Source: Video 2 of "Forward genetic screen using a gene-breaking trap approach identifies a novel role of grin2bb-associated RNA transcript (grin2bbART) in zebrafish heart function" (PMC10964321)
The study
The authors insert a gene-breaking transposon (pGBT-PX) at random in the zebrafish genome, raise families, and look for changes in living embryos. One line is studied for its heart, by comparing homozygous carriers with siblings.

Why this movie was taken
It shows the living heart at 2 days. The printed label reads "48 HPF pX 24F2 NOR": 48 hours post fertilization, probably the pGBT-PX line, F2 generation, and probably a normal (non-mutant) sibling; the exact genotype is not stated. The red-orange signal is probably RFP driven by the heart-specific myl7 promoter. Single panel. A is atrium and V is ventricle; O and IN are not explained, probably outflow and inflow ends. Frame interval, playback speed and scale are not given.

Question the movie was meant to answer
What do the size, shape and beating of the heart chambers look like in this embryo at 48 hpf?

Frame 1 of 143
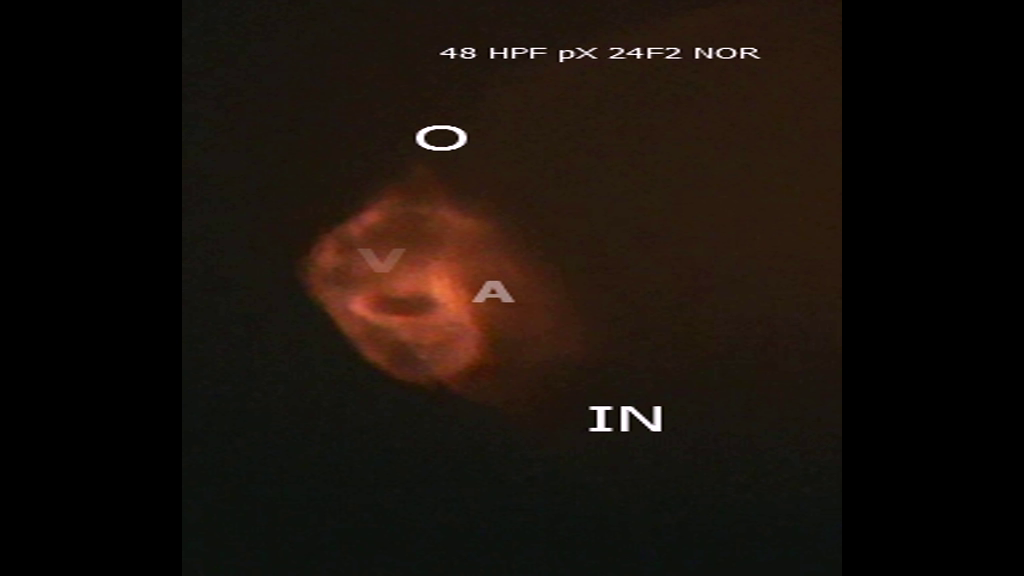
The embryonic zebrafish heart at two days is a looped, two-chambered tube: a thin muscle wall lined by endocardium, with extracellular matrix (cardiac jelly) between them. Blood normally enters the atrium from the sinus venosus, crosses the atrioventricular canal into the ventricle and leaves through the outflow tract. Pacemaker cells at the inflow end start each beat. Excitation sweeps the atrium, slows at the canal and then spreads through the ventricle, so the chambers contract in turn; this delay is already present at 48 hpf (PMC8371477). The RFP, probably driven by myl7, marks cardiomyocytes, leaving blood and endocardium dark. The movie probes whether chamber form and this alternating beat look normal in what is probably a non-mutant sibling, the baseline for judging homozygous carriers.

Here the heart has already looped, with the ventricle lying beside the atrium rather than in line with it. Ventricular myocardium forms a bright rim around darker areas, including a slit that could be lumen, the canal seen end-on, or a gap between folds of wall. The brightest band, facing the atrium, may be wall seen edge-on near the canal. The atrium is faint and blurred. It may lie deeper, but weaker expression is also likely, because the myl7 gene (cmlc2) is known to be strong in the ventricle and weak in the atrium at 48 hpf (PMC2773122). The ventricle looks at least partly filled, but one frame cannot fix the phase of the beat.

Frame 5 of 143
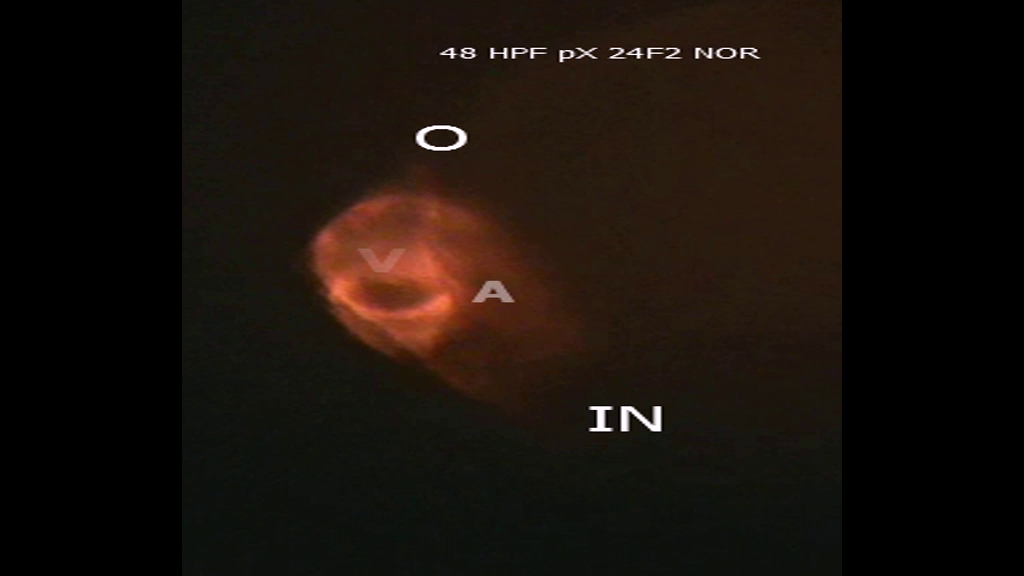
The ventricle is probably contracting. Its myocardium draws in strongly at the end nearer the inflow, where the lower lobe shrinks to a short wedge, while the wall near the outflow rounds up and the free side moves slightly inward. Most of the retraction comes early and then slows. Underneath, excitation probably releases calcium into the cardiomyocytes, and actomyosin shortening squeezes blood toward the outflow; blood is unlabelled, so ejection itself is not seen.

The dark slit widens and its lower rim becomes a bright, continuous arc as the ventricle shortens. A simple ventricular lumen should narrow in systole, so this favours a gap between folded walls or the atrioventricular canal seen end-on within a ring of muscle, although tilting of the heart could also open it. Alternatively, the shrinking lobe is tissue near the canal emptying into a filling ventricle. The faint atrium is more exposed where the lobe withdrew, but its blurred edge does not establish that it is filling.

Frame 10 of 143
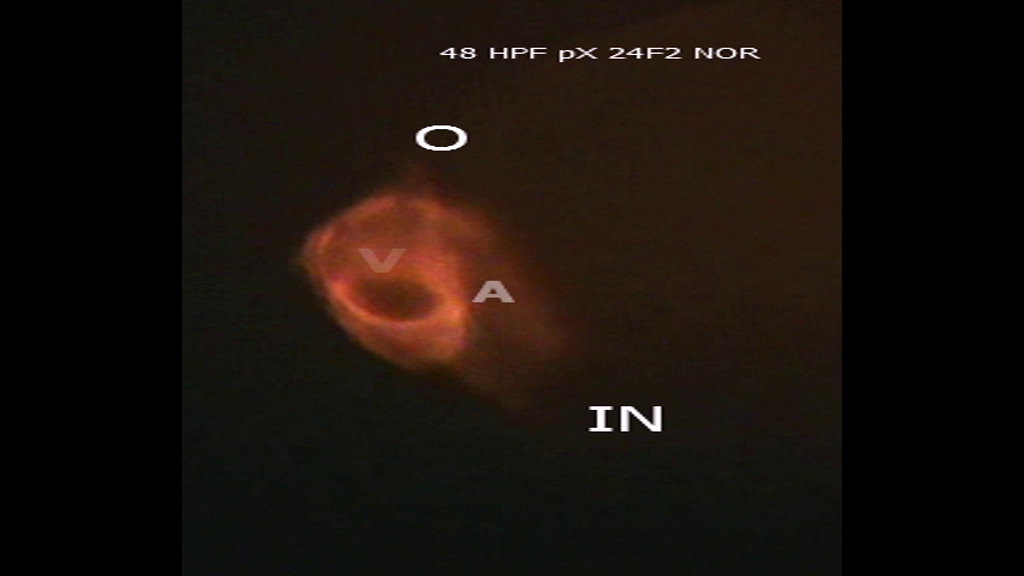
The ventricle has probably passed from contraction into relaxation and filling. Its shape holds nearly steady until about frame 8, like a turnaround between phases. Then the free side moves outward, the wedge-like lobe near the inflow broadens toward the atrium, and the dark slit opens into a rounded oval. Underneath, cardiomyocytes probably pump calcium back into the sarcoplasmic reticulum and out of the cell, cross-bridges detach, and the softened wall yields to incoming blood.

The atrium draws in on its outer side and brightens slightly over about frames 8–10, just as the ventricle starts to widen. This fits atrial contraction pushing blood forward, although the first slight widening could also come from suction by the relaxing ventricle. The atrial edge is blurred, and the whole heart may also be rotating.

The oval was already widening while the ventricle contracted, so it is not simply ventricular lumen filling. Its further opening as the atrium draws in is what an atrioventricular canal seen end-on would do; a gap between folded walls, opened by tilt, would also fit.

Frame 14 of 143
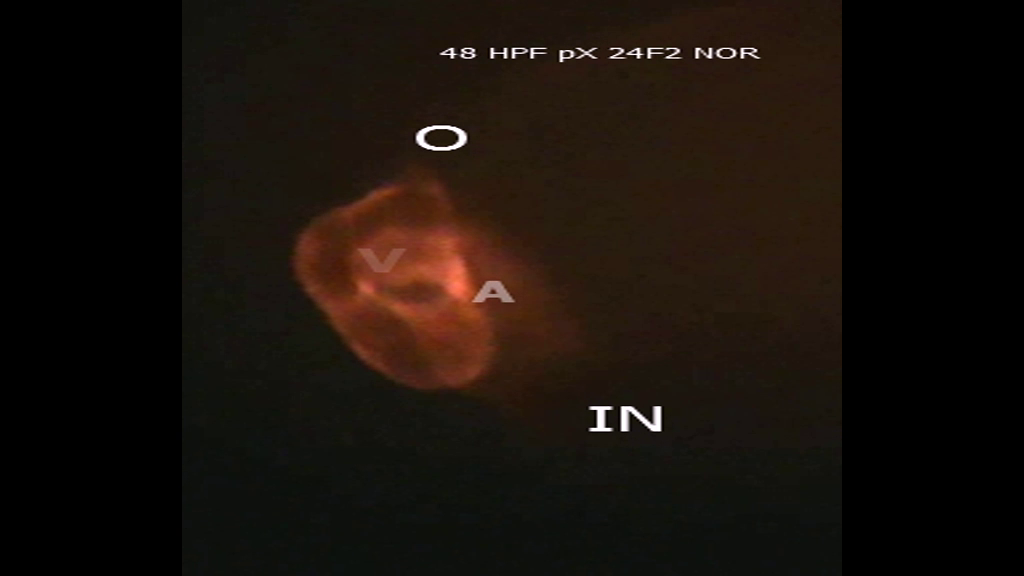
The ventricle is filling, quickly at first and then nearing a plateau. By frame 12 its lobe near the inflow has swollen into a broad, rounded sac and the free side toward the outflow has bulged; both then change more slowly. Relaxed myocardium is probably being stretched by incoming blood. Each lobe now has a thin bright rim around a dimmer interior, as expected if a thinner RFP-positive wall surrounds unlabelled blood.

The dark oval is widest around frames 10–11 and collapses to less than a third of that area by frame 12, while the ventricle is still enlarging, the opposite of what a filling lumen should do. It could be the atrioventricular canal narrowing behind the wave of atrial contraction, or a gap at the inner bend closed as the lobes swell; tilting could contribute to either. The bright tissue around it is probably canal muscle or folded wall seen edge-on.

The atrium's faint inflow end recedes by about frame 12, which fits atrial emptying, though the expanding ventricle may also be covering it. Its outer side, narrowest near frames 10–11, spreads again by frames 13–14. The atrium is therefore probably already relaxing while the ventricle is still full.

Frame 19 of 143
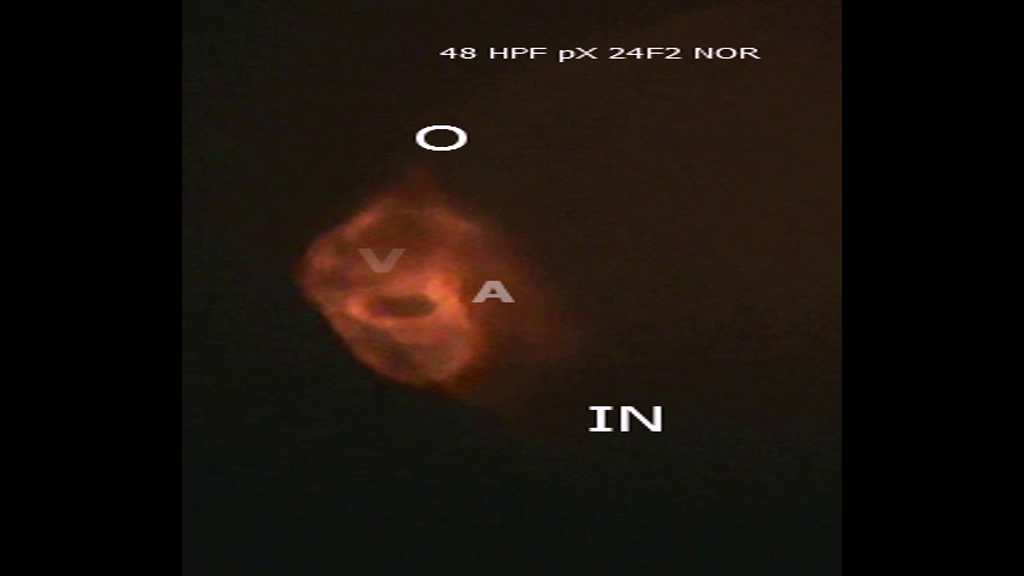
The ventricle probably passes from end-filling into its next contraction. Its lobe near the inflow bulges slightly further until about frames 15–16, then shortens and narrows through frame 19, while the free side pulls inward. The rims become thicker and more uneven, as expected if shortening cardiomyocytes thicken and crumple the wall around a shrinking lumen; calcium-triggered actomyosin contraction is the likely cause.

The wall near the outflow changes first, with its bright edge drawing back and leaving a faint cone toward the outflow while the other lobe is still at its fullest. This could be uneven contraction or blood shifting within the chamber, but the heart may also be tilting, so it does not map the path of excitation.

The dark oval is a narrow slit when the ventricle is fullest and begins to reopen as it shrinks, repeating its earlier behaviour. A gap at the inner bend would do this; so might the canal, if its own muscle relaxes before the ventricle has finished contracting. The atrium's blurred outline shifts too little to show whether it is refilling.

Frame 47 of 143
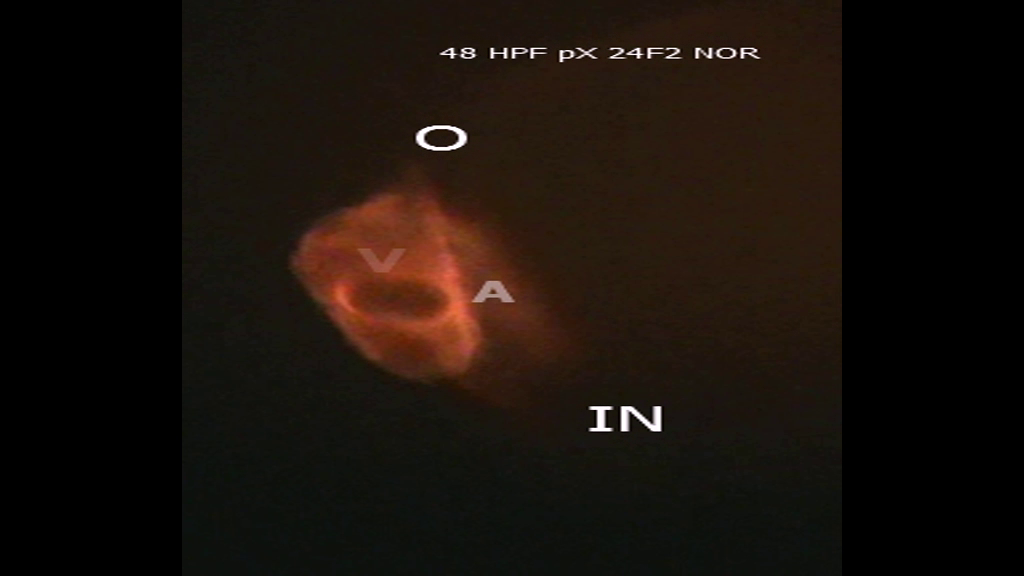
The heart is repeating a stable alternating beat, with the ventricle now early in filling. Matching shapes recur about every 18 frames, with no visible loss of chamber form or wall motion, as expected if a regular pacemaker drives each beat; the rate stays unknown without a frame interval.

The inflow-side lobe takes about as long to fill as to empty: it is smallest near frame 25, fullest near frame 34 and a wedge again by frame 43, then swells by frame 47. The free side moves less evenly, bulging over about three frames and drawing in over about five. Over frames 44–47 the broad, faint atrium narrows into a brighter band, its outer side drawing inward. This is better evidence than before that atrial contraction pushes blood into the relaxing ventricle. Conduction delay at the atrioventricular canal probably separates the two contractions, although blood and electrical activity are unseen.

The dark oval opens gradually as the ventricle contracts, reaches its widest at frames 46–47 as the atrium narrows, and is slit-like when the ventricle is full. Opening with atrial contraction fits the canal seen end-on; a gap at the inner bend that opens and closes with each beat is still possible.

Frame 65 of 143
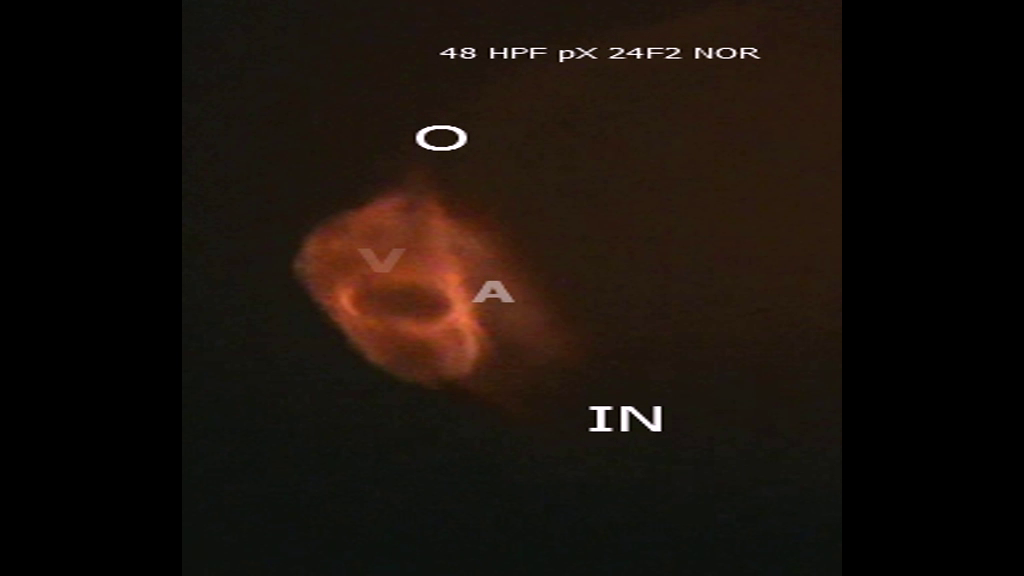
The heart keeps the same working state: both chambers and the loop return to almost the form they had at frame 47, with the ventricle again early in filling. The interval fits one more beat of about 18 frames, with no sign of a dropped beat or weakening wall motion. This is what steady pacemaker drive and reliable conduction to the ventricle would produce.

The atrium adds evidence for alternation. It is broad and diffuse toward the inflow while the ventricle is small, around frames 59–62, then narrows on its outer side by frame 65 as the ventricle swells. After the previous beat its outer side had already spread by about frame 50, before the ventricle began to shrink as a whole, and it stayed broad through ventricular contraction. The atrium therefore probably begins to relax and refill while the ventricle is still full.

The wall near the outflow again draws back around frame 53, exposing a faint cone while the inflow-side lobe is still full. Its recurrence makes this withdrawal a regular part of the beat, perhaps from blood shifting within the chamber or a tilt of the heart. The dark oval again peaks as the atrium narrows, at frames 64–65, and is slit-like when the ventricle is full.

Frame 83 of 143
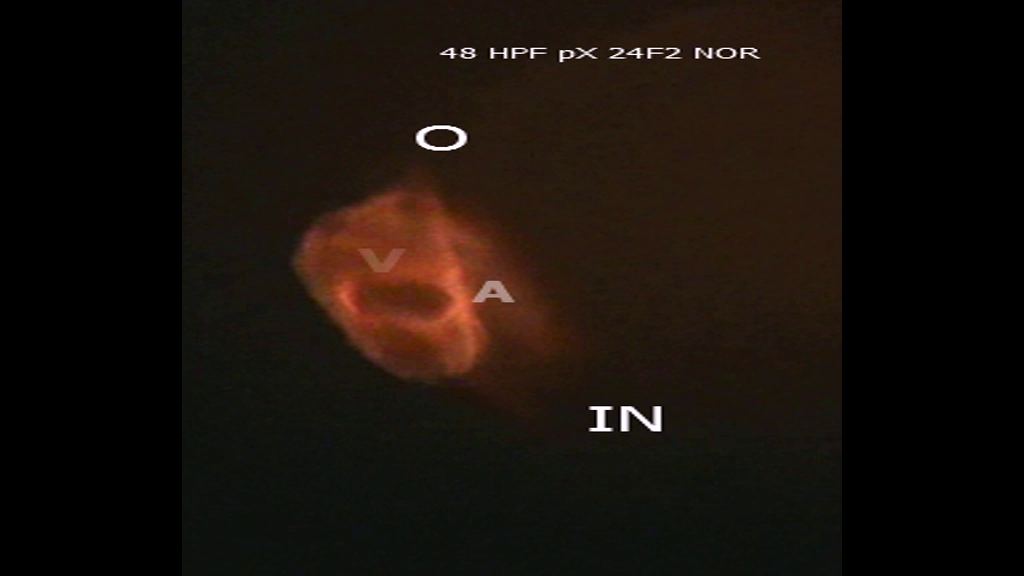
The heart completes what looks like one more beat of about 18 frames and returns to early ventricular filling, its chamber shape, loop and wall motion nearly unchanged. That is what steady pacing and reliable one-to-one conduction would produce. The faint atrium is again broad around frames 77–80, while the ventricle is small, then narrows by frame 83 as the ventricle swells.

The cone toward the outflow is clearest around frames 67–70 and remains faintly visible through ventricular contraction, around frames 74–80. Because blood is unlabelled, the cone is probably RFP-positive outflow-tract myocardium exposed as the ventricular wall draws away; shifting blood alone would not make it visible.

The oval is largest at frames 82–83, after the inflow-side lobe has begun to swell and just as the atrium is narrowest, yet narrow when the ventricle is full. Ventricular swelling alone therefore does not set its size. This timing suits an atrioventricular canal seen end-on that widens with atrial ejection. If it is instead a gap at the inner bend, unfolding or tilting of the heart probably opens it before the filled lobes close it.

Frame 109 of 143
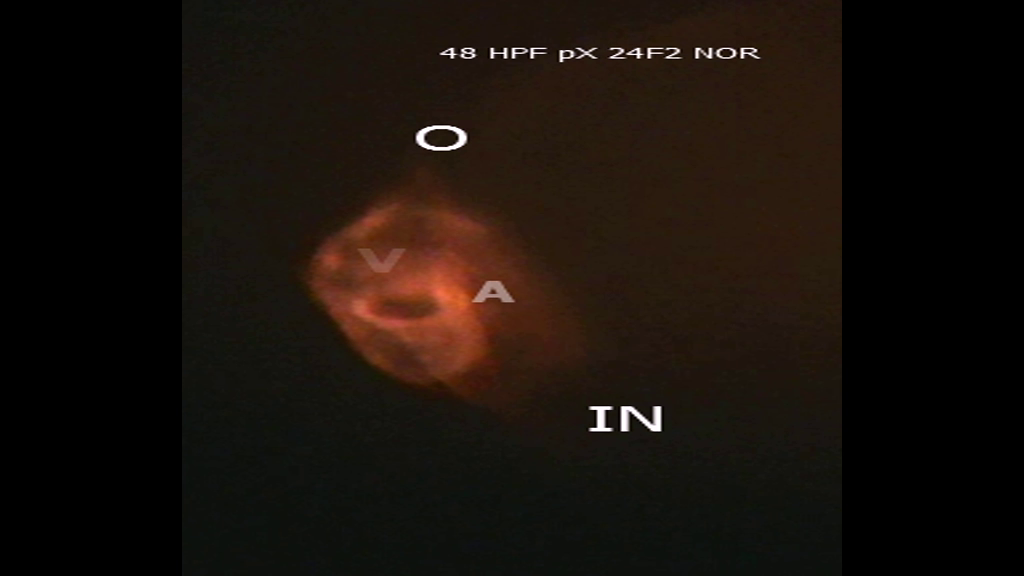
The heart is still beating steadily, and the ventricle is now partway through contraction. Frame 83 caught early filling, so the different shape here is phase, not remodelling. Chamber outline, loop and rims nearly match frame 91, about 18 frames earlier, with no dropped beat or weaker wall motion, as regular pacing and reliable conduction would produce.

The inflow-side lobe is smallest around frames 95–98, swells to a thin-rimmed sac by frame 102 and is fullest near frames 105–106, about nine frames after its smallest. It had taken a similar time to shrink from the previous beat, and it is drawing in just as fast by frame 109. Atrial contraction probably drives the main part of filling, because the atrium narrows around frames 98–101. The atrium is broad and diffuse again by about frame 104, before the ventricle shrinks, and stays so at frame 109 while ventricular actomyosin shortens, which fits refilling.

The cone toward the outflow reappears as the nearby wall withdraws, supporting exposed outflow-tract myocardium. The oval peaks near frame 100, when the atrium is narrow, and has collapsed by frame 102, as expected of an atrioventricular canal seen end-on. Its gradual reopening during ventricular contraction is less expected of a closed canal, so a gap at the inner bend is not excluded. Before valve leaflets form, blood is known to flow back through the canal (PMC2773122), so it need not stay shut.

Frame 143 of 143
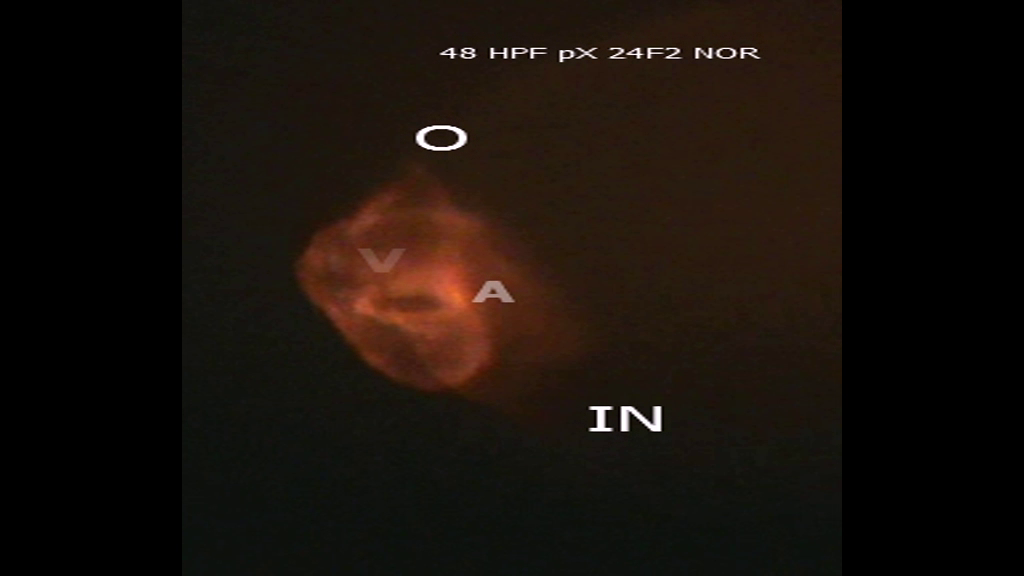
The ventricle ends the movie early in contraction, slightly before the phase at frame 109, which recurs at frame 127. Frame 143 closely matches frame 125, so the period is still about 18 frames, or roughly eight beats in all. Pacing and conduction to the ventricle therefore look steady.

In the last beat, the inflow-side lobe is smallest around frames 129–132, then balloons between frames 134 and 139. The atrium, broad while the ventricle is small, narrows as this happens, consistent with atrial contraction driving the fast filling. By frame 143 the rims are thickening as cardiomyocytes shorten. The cone is continuous with the full ventricle at frame 139, before a wall edge pulls away beneath it, so it probably includes the ventricle's tapering outflow end.

The heart thus shows a looped ventricle and atrium beating alternately, a plausible normal baseline. Without scale, timing or labelled blood, the movie cannot give chamber size, heart rate or valve competence.

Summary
The two-day heart works as two muscle pumps in series. Pacemaker cells at the inflow end normally start each beat, and delay at the atrioventricular canal, already present at 48 hpf (PMC8371477), lets the atrium empty before the ventricle contracts. Calcium-triggered actomyosin shortening then drives blood to the outflow tract. RFP, probably in cardiomyocytes, shows only wall motion here.

The ventricle completes about eight beats, each lasting roughly 18 frames. It is smallest near frames 5, 25, 43, 60, 78, 96, 114 and 132, when its rims are thick and bright. Its fastest swelling comes near frames 12, 30, 48, 66, 84, 101, 119 and 137, giving thin-rimmed lobes. The inflow-side lobe takes about as long to fill as to empty, roughly nine frames each; only the free side bulges faster than it retracts. The faint atrium narrows as the ventricle swells (frames 47, 65, 83, 98–101), consistent with atrial contraction filling a relaxed ventricle. It spreads again within a few frames, while the ventricle is still full, and stays broad through ventricular contraction. Loop form and wall motion last to frame 143, suggesting steady pacing and conduction.

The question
The movie answers this partly. The heart has a looped form, with the ventricle beside the atrium and a tapering end toward the outflow. The ventricle changes from compact and thick-rimmed (frame 5) to broad and two-lobed (frames 14 and 139). Its beat is regular: frames 47, 65 and 83 show nearly the same phase, and no beat is dropped. Alternation with the atrium is likely but less certain, because the atrium is blurred. Absolute size, heart rate, ejection fraction and valve function cannot be obtained without scale, timing or visible blood. The printed letters look widened, so the chambers' proportions may be stretched too. The form and rhythm fit a normal sibling. Among the study's other films, a heart labelled normal at 48 hpf also beats evenly, about every 15 frames, while one whose clipped label probably says mutant fills at uneven intervals of about 22–35 frames. Their frame rates are unknown, and single embryos cannot define normal.

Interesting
1. The ventricle's fastest filling coincides with atrial narrowing, on every clearly seen beat, after a slower first widening. This could mean that suction by the relaxing ventricle starts filling and atrial contraction supplies most of it; both kinds of filling are described in zebrafish embryos (PMC2773122). I am confident of the timing, moderately of its cause. High-speed light-sheet imaging with labelled red cells, plus calcium imaging of both chambers, would test it.

2. The dark oval opens slowly during ventricular contraction, jumps to its widest as the atrium narrows (frames 10, 46, 64, 82 and 100) and collapses within about two frames. The sharp peak suits the atrioventricular canal seen end-on, opening with atrial ejection; a round hole enclosed by ventricular muscle in another heart from the study fits this too. The slow reopening also suits a gap at the inner bend. Confidence in either is low to moderate. Volumetric imaging with an endocardial reporter would decide.

3. The wall near the outflow draws back about two or three frames before the inflow-side lobe shrinks (frames 19, 53). Excitation is known to run from the sinus venosus toward the outflow (PMC8371477), so the opposite order would be expected. Uneven contraction, shifting blood or tilt could explain it; confidence is low. Voltage mapping, and tracking single cardiomyocytes in three dimensions, would separate them.

